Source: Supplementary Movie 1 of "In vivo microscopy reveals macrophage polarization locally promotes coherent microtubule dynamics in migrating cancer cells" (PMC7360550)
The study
The authors film growing microtubules in human cancer cells inside live mouse xenograft tumours, compare them with the same cells in culture, and test what neighbouring macrophages do to them.

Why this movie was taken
It shows the imaging and tracking method in the animal. HT1080 human fibrosarcoma cells were grown in a mouse under a dorsal window chamber and imaged by confocal intravital microscopy. They express EB3-mApple (grey), which binds growing microtubule plus ends and appears as moving comets; shrinking or paused ends are not reported. Only a fraction of the tumour cells carry the label. Left: raw image. Right: same image with computed comet tracks overlaid; in the paper's similar figures track colours are random, and only tracks inside a marked cell are kept. Single focal plane. No clock or scale bar; such movies ran 40–130 s at 0.8–2.7 s per frame. No treatment is stated; it is probably the untreated or control-antibody counterpart of Movie 2 (anti-IL10R), but this is unsure.

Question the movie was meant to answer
Where, and in which directions, do microtubule ends grow within a tumour cell in the living animal?

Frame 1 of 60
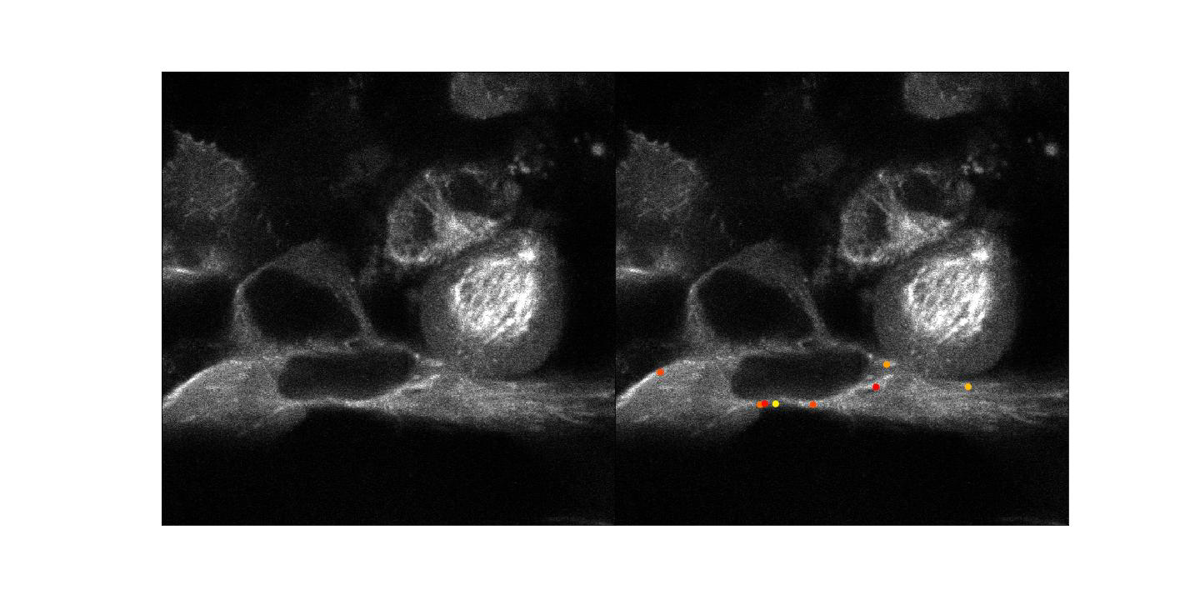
These HT1080 fibrosarcoma cells, growing in a living mouse, keep remodelling their microtubules: plus ends add GTP-tubulin, pause, shrink and regrow. From other work, EB3 binds the freshly added tubulin cap and drops off as it matures, so EB3-mApple should form a short comet only where an end is growing. Following comets will show where this cell extends its microtubules, and whether growth fans out from a centrosome or follows the cell's long axis.

The tracked cell is a spread, elongated interphase cell. Its oval nucleus excludes EB3, and cytoplasm runs out on both sides, squeezed to a thin strip beneath the nucleus. EB3 streaks there lie mostly lengthwise, suggesting an aligned array; the longer ones are probably bundles or EB3 along the lattice rather than single caps. The first track points lie only in this cell, several in the thin perinuclear strip, but one frame cannot give direction.

Its neighbours are in different states. The adjacent round cell is probably in mitosis, with EB3 concentrated in a dense, striated spindle-like body with a brighter spot, possibly a pole, at one end. The cell above the tracked one has a large EB3-free nucleus, and another contains several dark compartments, either nuclear lobes or vacuoles. Dark surroundings may hold unlabelled tumour or host cells.

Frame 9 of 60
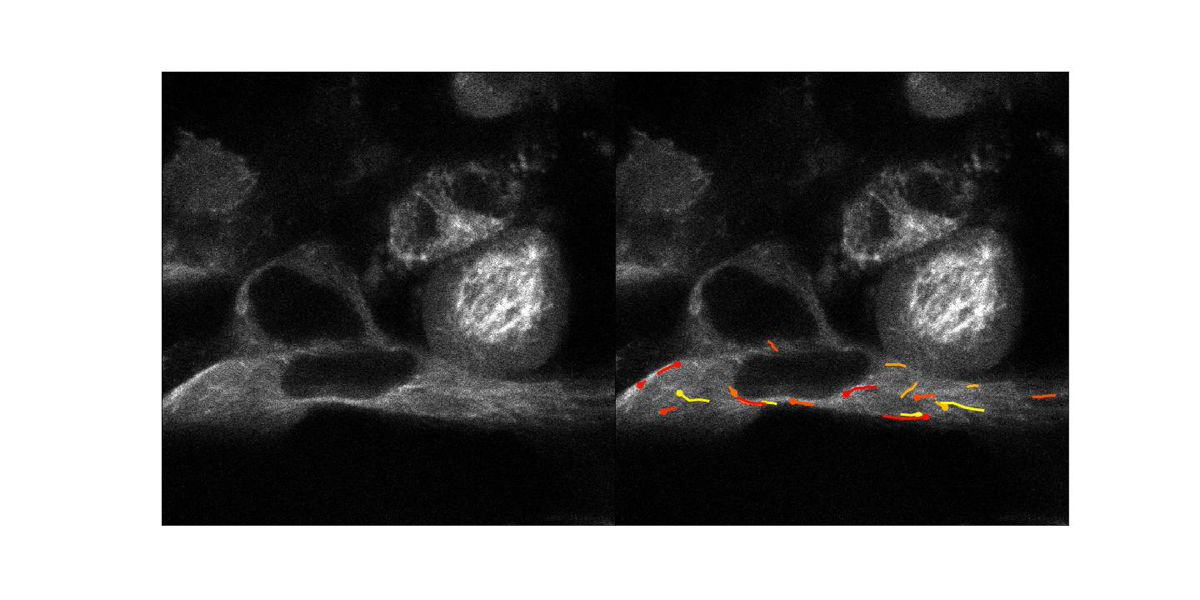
The tracked cell is growing microtubules lengthwise, and mostly away from its nucleus. In the arm beside the mitotic neighbour, several plus ends run outward, while only one or two grow back toward the nucleus. Beneath the nucleus, ends advance through the thin strip toward the opposite arm, one bending around the end of the nucleus, and in that arm most continue outward, with one or two heading inward along the cell edge. This fits an aligned array with an outward bias and a minority of opposite ends. The bias could come from an organising centre beside the nucleus, on the mitotic neighbour's side, where bright EB3 streaks meet but no discrete focus is resolved. Inward ends may be microtubules seeded away from the centrosome, for example at the Golgi, or ones that curved back.

Several tracks have already stopped, through pausing, catastrophe or leaving the focal plane.

The round neighbour keeps its spindle-like body while the internal EB3 streaks rearrange, consistent with rapid turnover. Its polar spot almost fades into the body around frame 5 and returns by frame 9, probably by moving through the focal plane; no pole separation or division is visible.

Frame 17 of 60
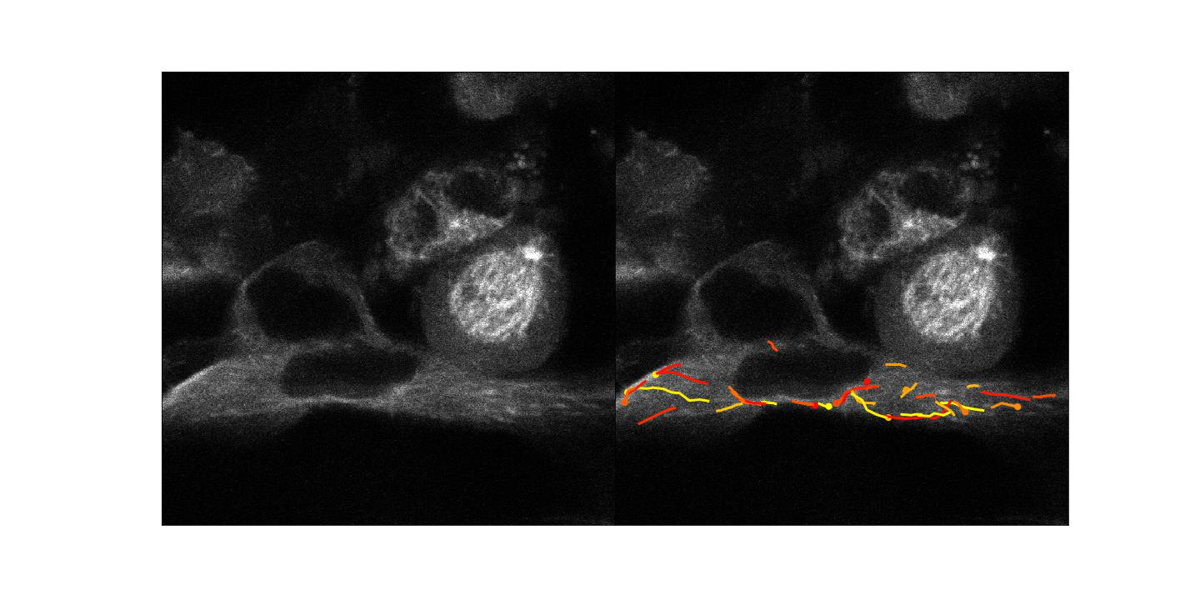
The tracked cell keeps extending microtubules along its long axis, and its outward bias is now clearer. In the arm away from the mitotic neighbour, one plus end has run from near the nucleus almost to the edge of the imaged region, a long stretch of persistent growth. In the other arm, a new end started beside the nucleus and angled out to the cell's lower edge, while others advanced farther along the arm. Another end near the same nuclear tip grew the opposite way, into the strip beneath the nucleus. These diverging paths fit nucleation near that tip, though no centrosome is visible. Within the strip, one newer end moves back toward the mitotic-side arm, so growth there is two-way and polarity is at least locally mixed.

The mitotic cell's polar spot brightens strongly, with short rays around it, probably astral microtubules. A small focus also sharpens in the cell above it, so slight tissue or focal drift is a likelier cause than rapid EB3 recruitment. No division is visible.

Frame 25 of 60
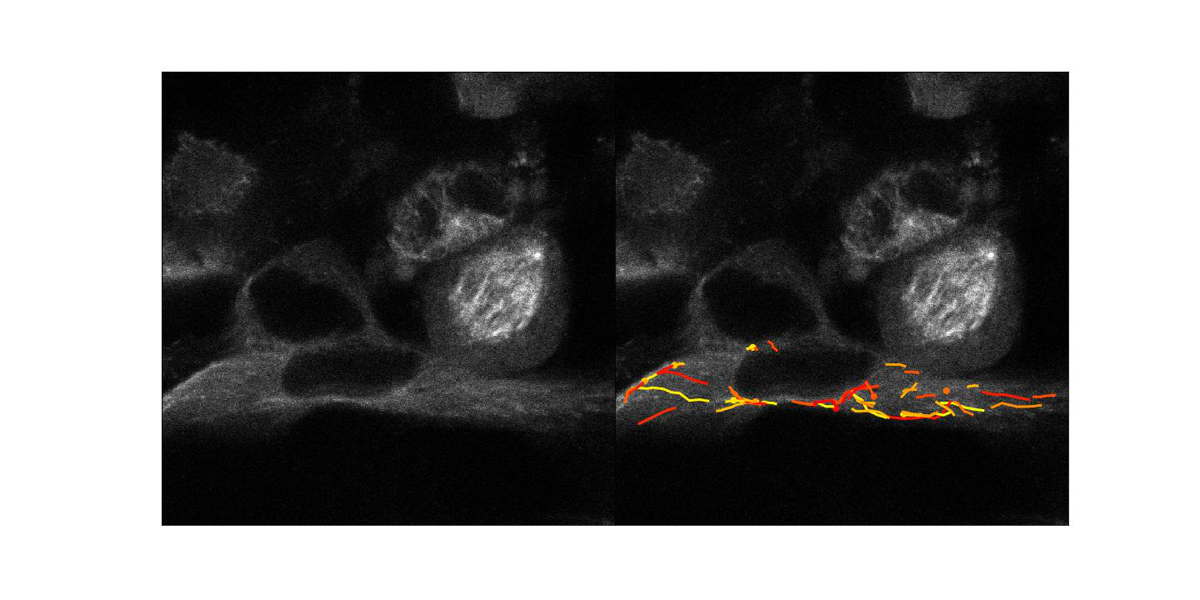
The tracked cell keeps starting new growth events, many of them close to the nucleus. In the mitotic-side arm one plus end ran farther out along the cell axis, then its track ended. Two others ran the opposite way along that arm's lower edge, back toward the nucleus, over a route that outward ends had used earlier; this is direct evidence that oppositely growing microtubules share the edge. New short tracks cluster at both ends of the nucleus and above it, where ends barely advance. These could be brief growth episodes cut off by pausing or catastrophe, or microtubules tilting out of the focal plane. Along the far arm's upper edge, one end creeps outward slowly, so growth speed differs between ends.

Beside the mitotic-side nuclear tip, untracked EB3 streaks briefly fan toward the cell's lower edge (18–21), and a compact focus begins to stand out there by 24–25. This fits a centrosome, though crossing comets could look similar. Starts at the other tip would then need a second nucleation site or rescue of existing microtubules.

In the mitotic neighbour, the oblique EB3 streaks stand out again after a meshier moment at 17. They run within about 10° of the line to the polar spot, strengthening the spindle reading. The spot becomes more compact but is as bright relative to the spindle as before, so the overall fading is probably bleaching. No chromosome separation or division is evident.

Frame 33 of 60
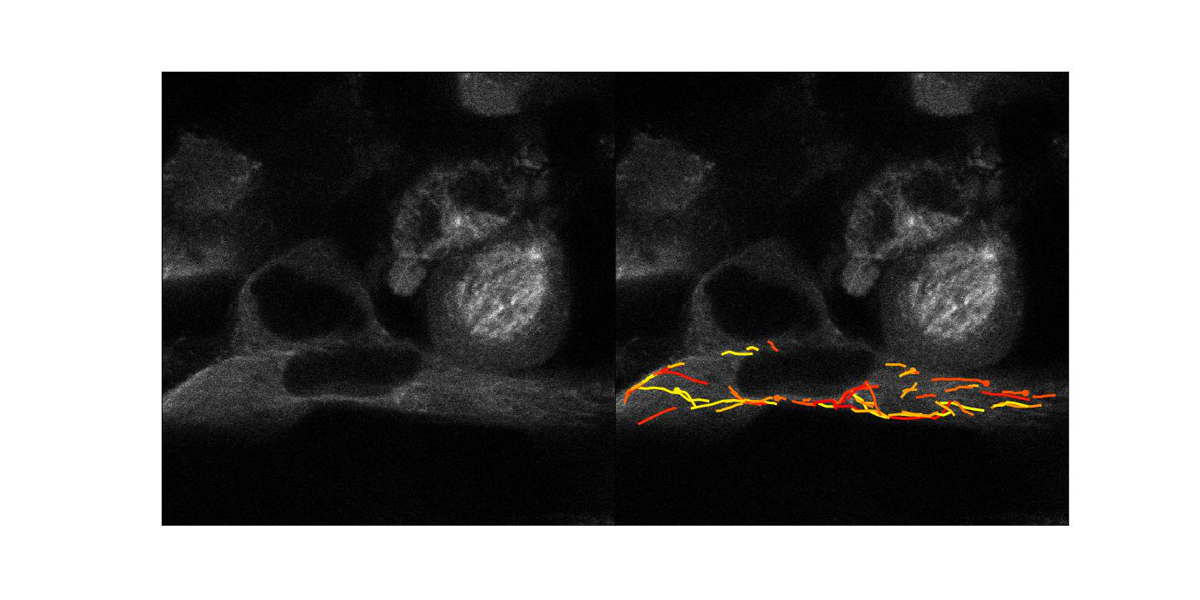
The tracked cell again extends microtubules into both arms, so the short, stalled growth near the nucleus was not a lasting change. In the mitotic-side arm, at least three plus ends run outward on nearly parallel paths, two starting well out along the arm. This fits rescue of existing microtubules, or growing ends entering the focal plane, within an aligned array. In the opposite arm, an end beginning beneath the nuclear tip runs outward, then bends up toward a path used earlier. It may be following an existing microtubule, though chance overlap is possible. Above the nucleus, another end advances from that arm's cytoplasm onto the nuclear upper corner, so inward growth persists; ends beneath the nucleus barely move. The EB3 focus beside the mitotic-side nuclear tip recurs, with short streaks pointing from it to the lower edge (30–33), as expected if it is a centrosome.

The multi-compartment cell pushes out a rounded lobe. From 25 to 31 its tip advances by about a tenth of the tracked nucleus's length and it fills with diffuse EB3 without clear streaks, then holds its size. This is probably a bleb, a protrusion driven by internal pressure and cytoplasmic flow [PMC3989058]. The cell's edge stays in place at its neck, so focal drift alone is less likely. The mitotic neighbour keeps its oblique streaks and polar spot, both softer, without visible division.

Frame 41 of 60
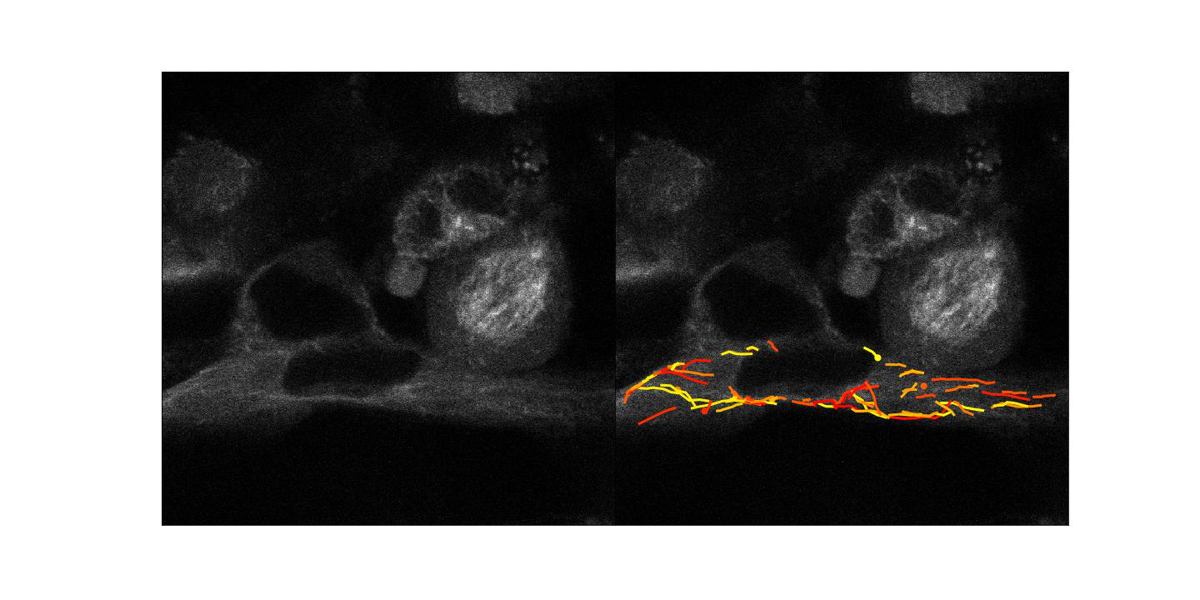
The tracked cell now grows microtubules mainly into the arm away from the mitotic neighbour. Two plus ends appear just beyond that nuclear tip and run outward almost side by side, converging on the upper-edge route used earlier before their tracks end. A third creeps outward ahead of them. This repeated use strengthens the idea that new ends follow existing microtubules or bundles, though the narrowing cytoplasm could channel them too. Their starts could be local nucleation, rescue, or entry into the focal plane.

In the opposite arm, the parallel outward runs have ended and little replaces them. One new end leaves the nucleus's upper edge and angles outward around its tip. With so few ends, this imbalance is probably chance timing rather than a polarity switch.

The mitotic neighbour's polar spot fades slightly while its oblique streaks persist. No second pole is clearly resolved, so the spindle is probably tilted, and its mitotic stage remains uncertain.

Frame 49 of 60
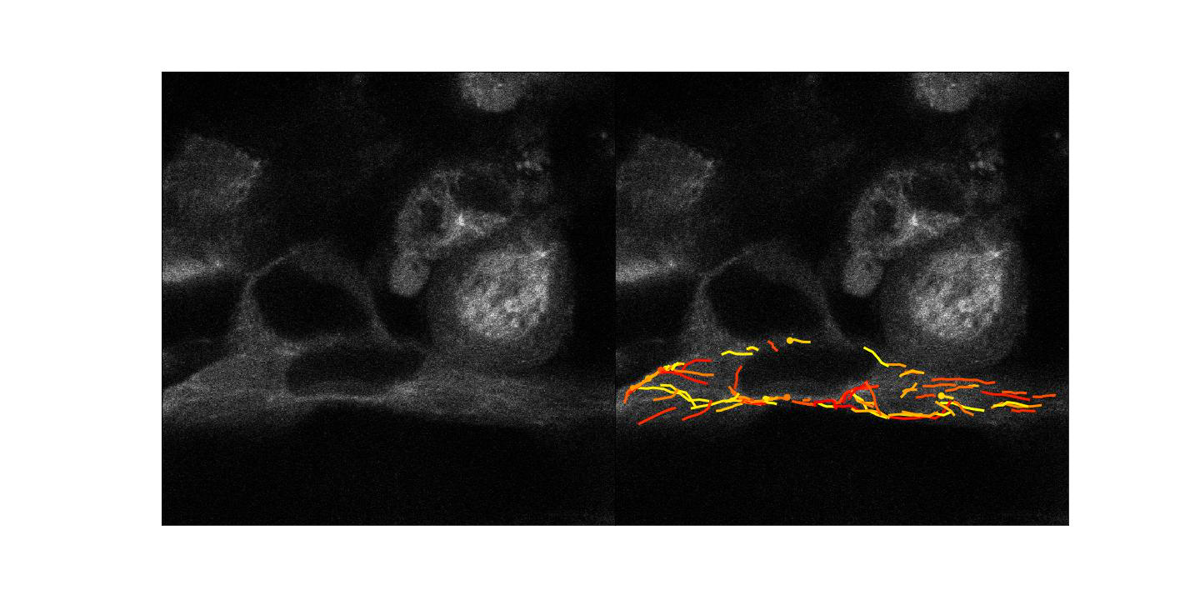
The tracked cell resumes outward growth into the mitotic-side arm, so the earlier imbalance was probably chance timing rather than a polarity switch. One plus end runs steadily outward along the arm's axis and another advances farther out, while a later one grows back toward the nucleus, keeping polarity mixed. In the opposite arm, another end advances outward along the lower edge, then its track ends.

Nearer the nucleus, growth follows the nuclear contour. A new end starts beside the far-arm tip and curves down around it to the mouth of the strip, cutting across the cell's long axis. Another advances along the nucleus's upper edge toward that arm, about as fast as ends in the arms, although this thin layer also borders the cell above and their boundary is not resolved. The nucleus probably acts as an obstacle that steers microtubules locally. Ends beneath it barely advance.

In the mitotic neighbour, EB3 looks more mottled at 49, with dark gaps, but one frame earlier the oblique streaks were still present at the same angle. Brief comet turnover or noise in a dimming image is therefore likelier than spindle disassembly or anaphase. The polar spot stays at its reduced brightness and keeps its distance from the spindle's centre.

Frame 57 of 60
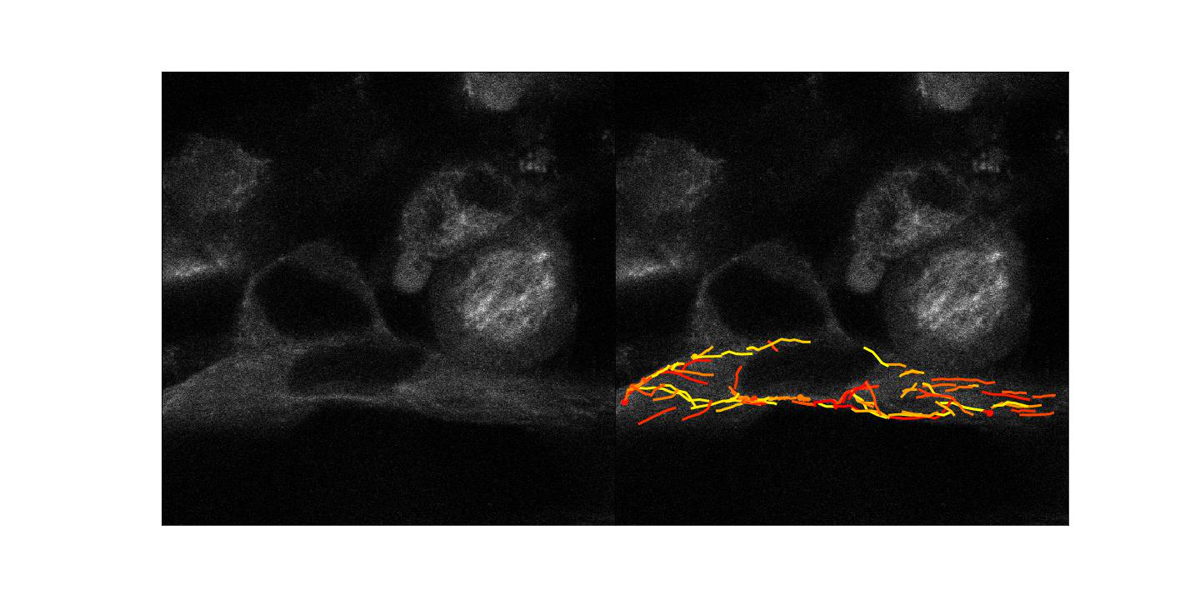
The tracked cell keeps growing microtubules in both directions along its length. Above the nucleus, one plus end follows the nuclear contour toward the far arm, though it could belong to the cell pressed against that edge. Another advances from the nuclear corner into the far arm, while a third near the same corner grows the opposite way. Opposed growth so close together is strong evidence for locally mixed polarity. Farther out, an end nears the edge of the imaged region. In the mitotic-side arm, one runs outward along the lower edge before its track stops, while two others, one after the other, grow inward toward the nucleus.

The accumulated paths show a mostly lengthwise array, with local bending around the nucleus. In the arms, outward runs outnumber inward ones by roughly five to one, so a centre near the nucleus could supply most of them, and the recurring EB3 focus beside the mitotic-side nuclear tip is a candidate. Growth is slower in the strip beneath the nucleus and goes both ways. Reused routes fit guidance by existing microtubules or confinement in narrow cytoplasm; this movie cannot separate them.

The mitotic neighbour keeps its oblique EB3 streaks and polar spot, so the mottled look at 49 was a brief fluctuation. No chromosome separation or division is visible.

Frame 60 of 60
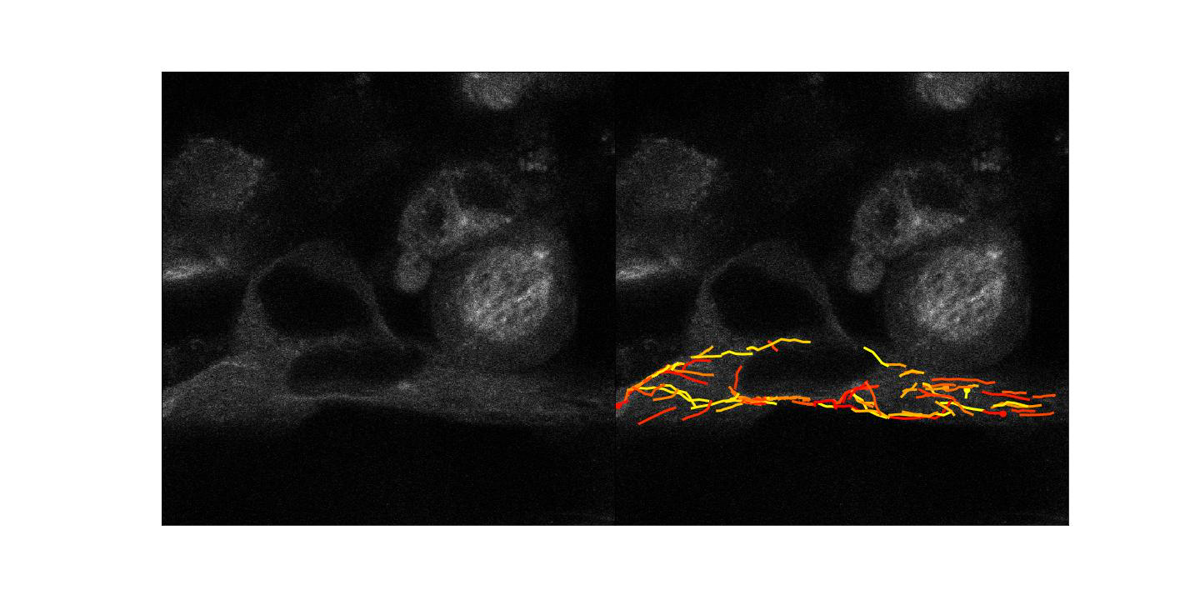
The tracked cell ends the sequence still extending microtubules outward in both arms. One plus end advances along the lower edge of the mitotic-side arm, and a new track starts nearby but barely moves. In the far arm, another reaches the field boundary, beyond which the cytoplasm continues.

The EB3 focus beside the mitotic-side nuclear tip, near where several paths diverged, is now at its clearest. Its recurrence at nearly the same place while comets come and go makes a centrosome probable, although its brightness fluctuates and overlapping comets could look similar. One such centre could supply much of the outward growth, while inward ends would still require other nucleation sites or curved microtubules.

The mitotic neighbour's oblique streaks remain, grainier as the image dims, and its polar spot remains at the same distance from the spindle's centre; no division is seen.

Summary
A growing microtubule end adds GTP-tubulin, and EB3 binds that fresh region until it matures (about 2–2.5 s in cultured HT1080 cells [PMC8606533]), so moving EB3-mApple comets report growth only. In this tumour, the tracked interphase fibrosarcoma cell kept extending microtubules throughout, mostly along its long axis and away from the nucleus. By frames 9–17, ends ran outward in both arms while a few grew inward or both ways through the thin strip beneath the nucleus. Around 18–26, many tracks near the nucleus were short, and two ends ran inward along an edge used earlier by outward ones. Outward runs returned in both arms by 33, favoured the far arm at 41, then resumed on the mitotic neighbour's side at 49; these swings were probably chance. Ends curved around the nucleus at 41–57, and outward growth continued to frame 60. The round neighbour kept a spindle-like body whose streaks pointed toward its one polar spot, without visible division. Another neighbour pushed out a bleb-like lobe (25–31). With no clock, similar movies imply 40–130 s in total. Signal in the tracked cell falls by about half by frame 37, probably through bleaching, then levels off with frame-to-frame jumps, so late comet counts and brightness are unreliable.

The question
Partly answered. Plus ends grew in both arms, in the strip beneath the nucleus and probably along its upper edge, where the cell above is not separable. Most paths lay lengthwise. In the arms, outward tracks outnumbered inward ones by roughly five to one, but inward growth persisted (9, 25, 33, 49 and 57). Growth beneath the nucleus was slower and went both ways. The array is therefore aligned and mainly outward-growing, with a minority of opposite ends; it need not lack a centre. Frames 33 and 60 show the accumulated layout; direction comes from following track heads between frames. The movie does not settle where microtubules start, because tracks may begin at nucleation, rescue or entry into the single focal plane. One cell, without a culture or macrophage comparison, cannot show what the tumour environment contributes.

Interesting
First, an EB3 focus recurs beside the mitotic-side nuclear tip from about frame 24 to 60, near diverging paths and short fans of streaks (18–21, 30–33), yet growth also starts at the other tip. The cell may combine a centrosome with other nucleation sites, such as the Golgi. Confidence is moderate for a centrosome, low for the Golgi. Labelling both, with volumetric imaging and regrowth after nocodazole washout, would test this.

Second, successive ends reuse routes, along the far arm's upper edge (33–49) and, in opposite directions, along the mitotic-side arm's lower edge (5–26). Existing microtubules may guide new ones, or narrow cytoplasm may confine them. Reuse is fairly clear, the mechanism is not. Co-imaging tubulin with EB3, and comparing cells in confining channels, could separate these.

Third, the multi-compartment neighbour holds an EB3 focus between its dark compartments from about frame 11, and a rounded lobe extends from its edge within about six frames (25–31), then persists to the end. It may be a cell with a lobed or multiple nuclei around a centrosome, making a bleb. Confidence is moderate for the bleb, low for the rest; vacuoles remain possible. DNA, centrosome and membrane markers in z-stacks would decide.

